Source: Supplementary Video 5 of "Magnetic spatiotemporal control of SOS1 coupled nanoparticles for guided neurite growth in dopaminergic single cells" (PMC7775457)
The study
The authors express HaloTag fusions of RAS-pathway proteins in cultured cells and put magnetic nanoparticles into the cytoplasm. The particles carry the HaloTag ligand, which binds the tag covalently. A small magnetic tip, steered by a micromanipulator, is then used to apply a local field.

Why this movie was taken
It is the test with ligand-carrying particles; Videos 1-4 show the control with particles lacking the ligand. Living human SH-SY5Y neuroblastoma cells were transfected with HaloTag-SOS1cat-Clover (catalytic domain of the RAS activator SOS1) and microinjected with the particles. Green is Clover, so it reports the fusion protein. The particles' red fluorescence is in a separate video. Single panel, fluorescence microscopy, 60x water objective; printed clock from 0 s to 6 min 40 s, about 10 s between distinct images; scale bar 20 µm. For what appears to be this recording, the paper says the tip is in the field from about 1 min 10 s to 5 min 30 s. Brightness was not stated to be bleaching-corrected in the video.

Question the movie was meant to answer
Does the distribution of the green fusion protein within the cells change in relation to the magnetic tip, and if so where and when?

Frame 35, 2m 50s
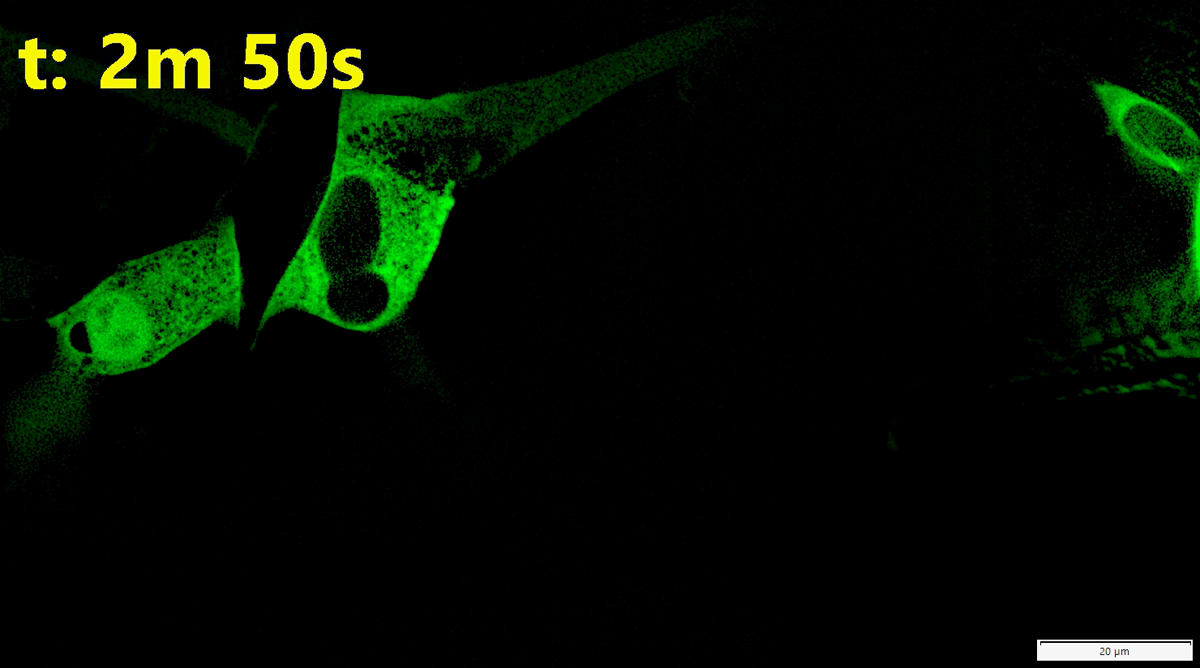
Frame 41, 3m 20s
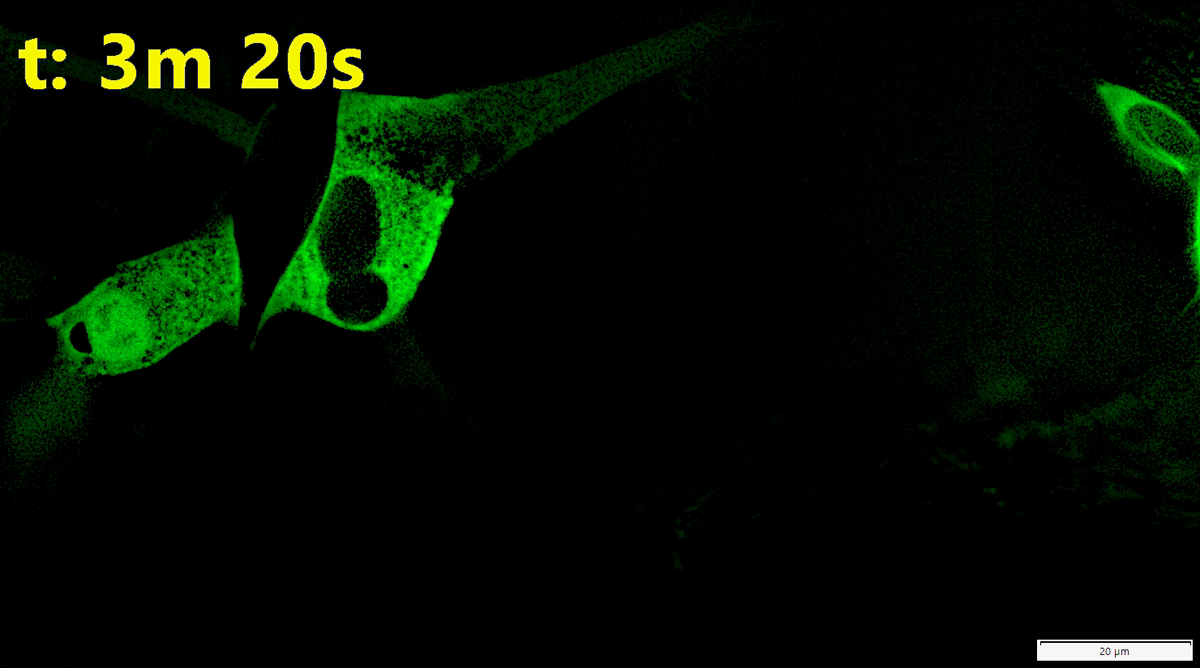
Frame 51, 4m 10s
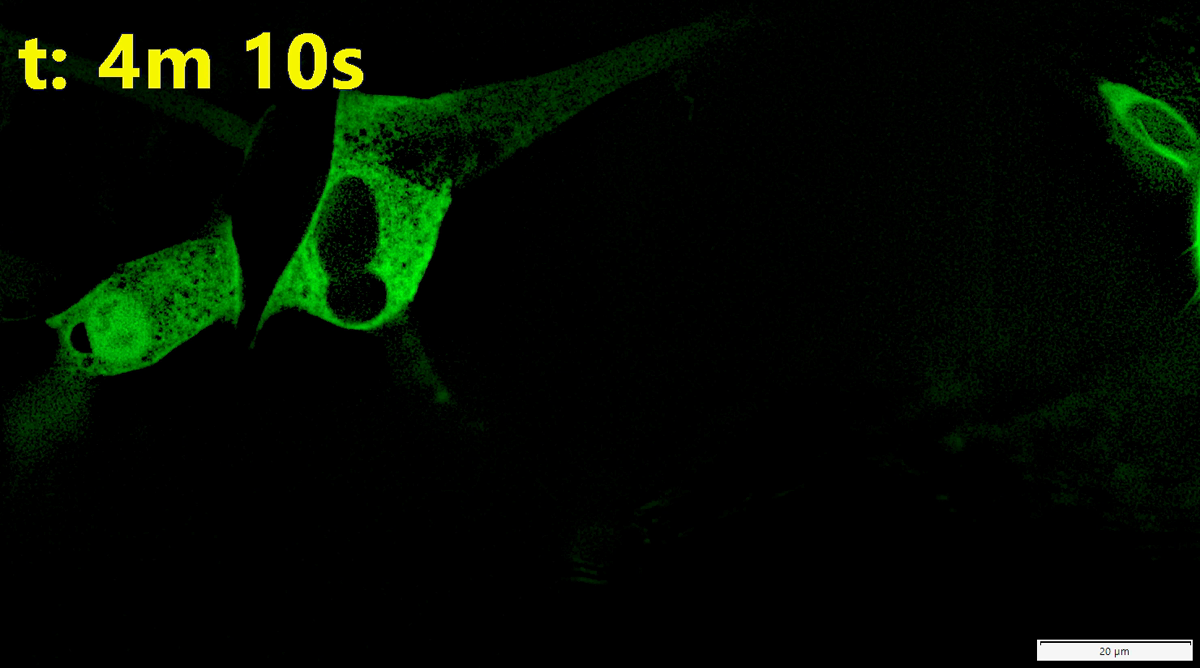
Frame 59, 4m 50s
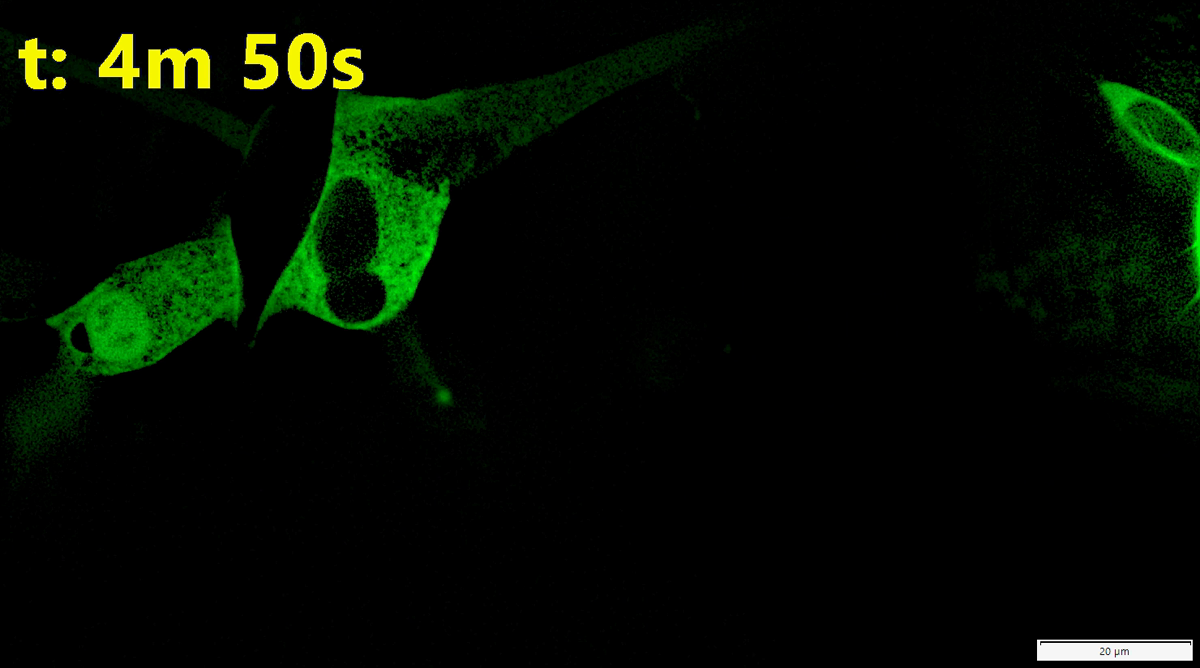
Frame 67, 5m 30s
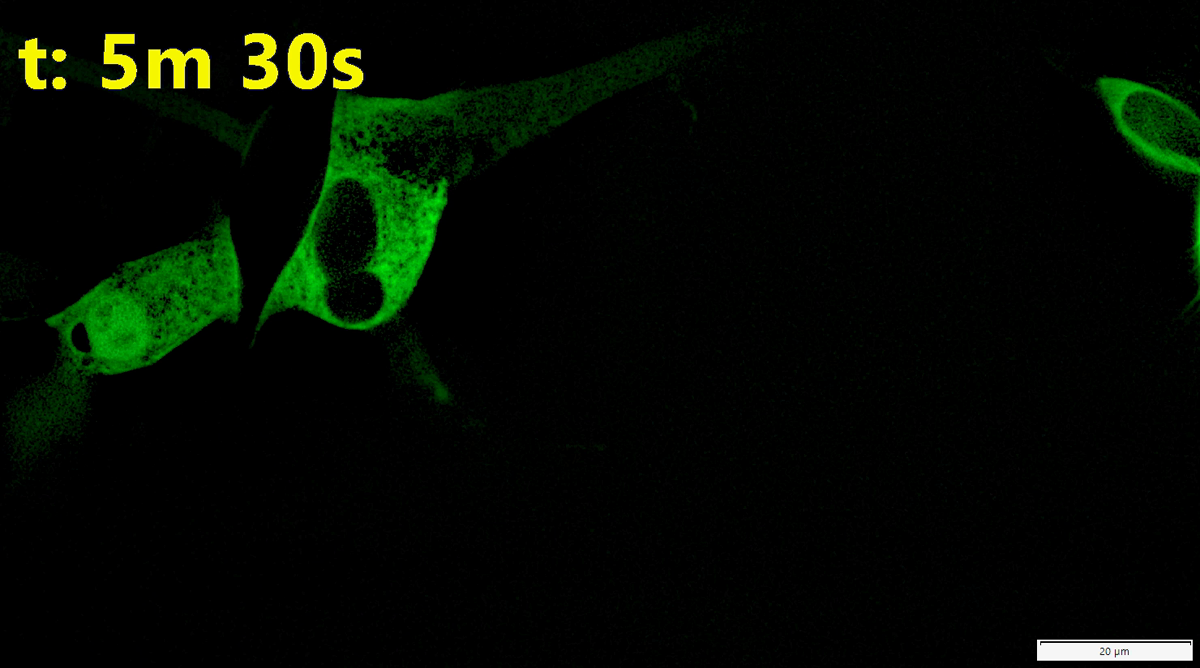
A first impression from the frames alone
SOS1cat becomes modestly one-sided as the tip approaches, peaking near 4 min. Seen: the flank holds or slightly gains brightness while the opposite flank dims more than the neighbour does. The contrast rises mainly from about 3 min 10 s and relaxes as the tip moves off. From the notes: particles shift the same way in the paired recording, several times more strongly, and the ligand-free control stays flat. Inference: slow transport of particle-bound fusion against a large diffusing pool. The flank was already the brighter one at the start, so only the change counts.

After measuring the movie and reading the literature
Magnet shifts SOS1 towards one cell side
In one cell, the green SOS1 protein became about 15-20% brighter along the edge facing an approaching magnetic tip and largely evened out afterwards, as the authors themselves report and plot.

Limits first: this is one recording with ligand. Of two expressing cells I could measure, one shows the shift. No volume marker was imaged and the tip was never placed on the other side, so the mechanism cannot be settled from these files.

SOS1cat is normally spread through the cytoplasm. The question is whether magnetic particles that grab its HaloTag can haul some of it to the cell side nearest a magnet. In the central cell, the rim of the named flank, divided by the neighbour to remove bleaching, is steady to 1% in the first minute, 3% up with a remote tip, then 13% and 17% up after 3 min 10 s. It peaks at 1.215 at 4 min and falls to 1.035 after the tip leaves. Other references put the peak at 1.27-1.28 and the end at 1.09-1.11. The opposite flank loses only about 3.5% relative to the neighbour. The flank was already brighter at the start, as the first reader said.

Particles shift far more: their flank ratio goes from 1.3-1.7 before the tip to 7.6. Green tracks red at the rim (r = 0.93; 0.52 between successive images). A green spot forms at the small neurite's end where particles arrive. In one ligand-free recording the particles pile up 4-7 fold on one side while the within-cell green ratio stays at 1.013.

Several measurements go the other way. The neighbour's edge gains particles but no green (0.93-1.02). Green and red part company after the tip leaves. A pixel map links them better after removal than at the peak. In the control, dividing by another cell gives a slow upward drift to 1.07 at 6 min and 1.12 at the end, so a few percent of any neighbour-normalised gain is uncertain, though such a drift does not reverse.

Bleed-through is too weak: at most about 0.08 of red against a slope of 0.43 needed. Local thickening remains the serious rival, since the edge profile changes when the tip arrives. I put transport of bound protein at about 75% for this cell; the free pool is inferred.

None of this is new. Fig. 4 points arrows at this flank, Fig. 5B plots both flanks with bleaching correction and a 12% redistribution, the text calls the response comparable yet weaker, and Supplementary Fig. 2 shows the negative control. HaloTag-eGFP was moved in HeLa cells by the same principle earlier, according to the review PMC5962660. The observation stands for one cell, and it is the paper's own result.

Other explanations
(1) Local thickening, edge rounding or focus as particles pull on the membrane: about 18% as the main cause, and possibly a contributor. For: edge moves and its profile steepens once the tip comes; neighbour null. Against: reversal, green neurite spot, flat within-cell green ratio in the control under strong pile-up. Not decidable without an untagged dye. (2) Bleed-through of red into green: under 3%. The tip (about 115-170 red) adds at most about 12 green over its surroundings, and bright particles (about 200 red) in a weakly or non-expressing control region sit at 4-15 green, a ratio of at most ~0.08; the rim needs a slope of 0.43. (3) Unequal bleaching or drift: about 3%. In the control, rim divided by ANOTHER cell creeps up steadily to 1.07 at 6 min and 1.12 at the end, ignoring particles, so a few percent of the neighbour-normalised gain could be this. It cannot make a rise and fall, and the within-cell rim/opposite ratio also rises and falls. (4) Non-covalent sticking to particles: about 1%, opposed by the control.

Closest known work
PMC7775457 (source, opened): same cell, same flanks, same ROI comparison, same control and conclusion. Left as new: nothing of substance. PMC5962660 (review, opened): its Fig. 5E,H legend describes Etoc et al. 2015, HaloTag-eGFP repositioned in HeLa cells by HaloTag-ligand silica particles and magnetic tweezers, protein and particles correlated; same principle, different cargo and cells (original not opened). PMC8471295 (opened): microinjected magnetoferritin gathers at a tip with time constant 2.2 min and relaxes in 3.1 min; similar timescale, HeLa cells, particles rather than a captured RAS activator.

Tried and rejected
First deep ROI: drifted before the tip came (1.39 to 1.51) and probably overlapped the nucleus. Rim/inner-cytoplasm: rises (peak 1.178) but noisy. Pixel map of green against red gain: does not isolate the tip effect. A first neighbour-edge ROI (rows 300-370) gave green gains of 1.05-1.13, but it ran past the cell's slanted lower side (rows from 340) and its SD was 0.040; replaced by a check, which shows no gain (a check rejected there). A reference box labelled nucleus-like lay mostly off the cell (21 falling to 8 grey levels) and was dropped. Control rim / another cell: drifts steadily and is not a clean null; the within-cell ratio was used. Four literature searches gave nothing closer.

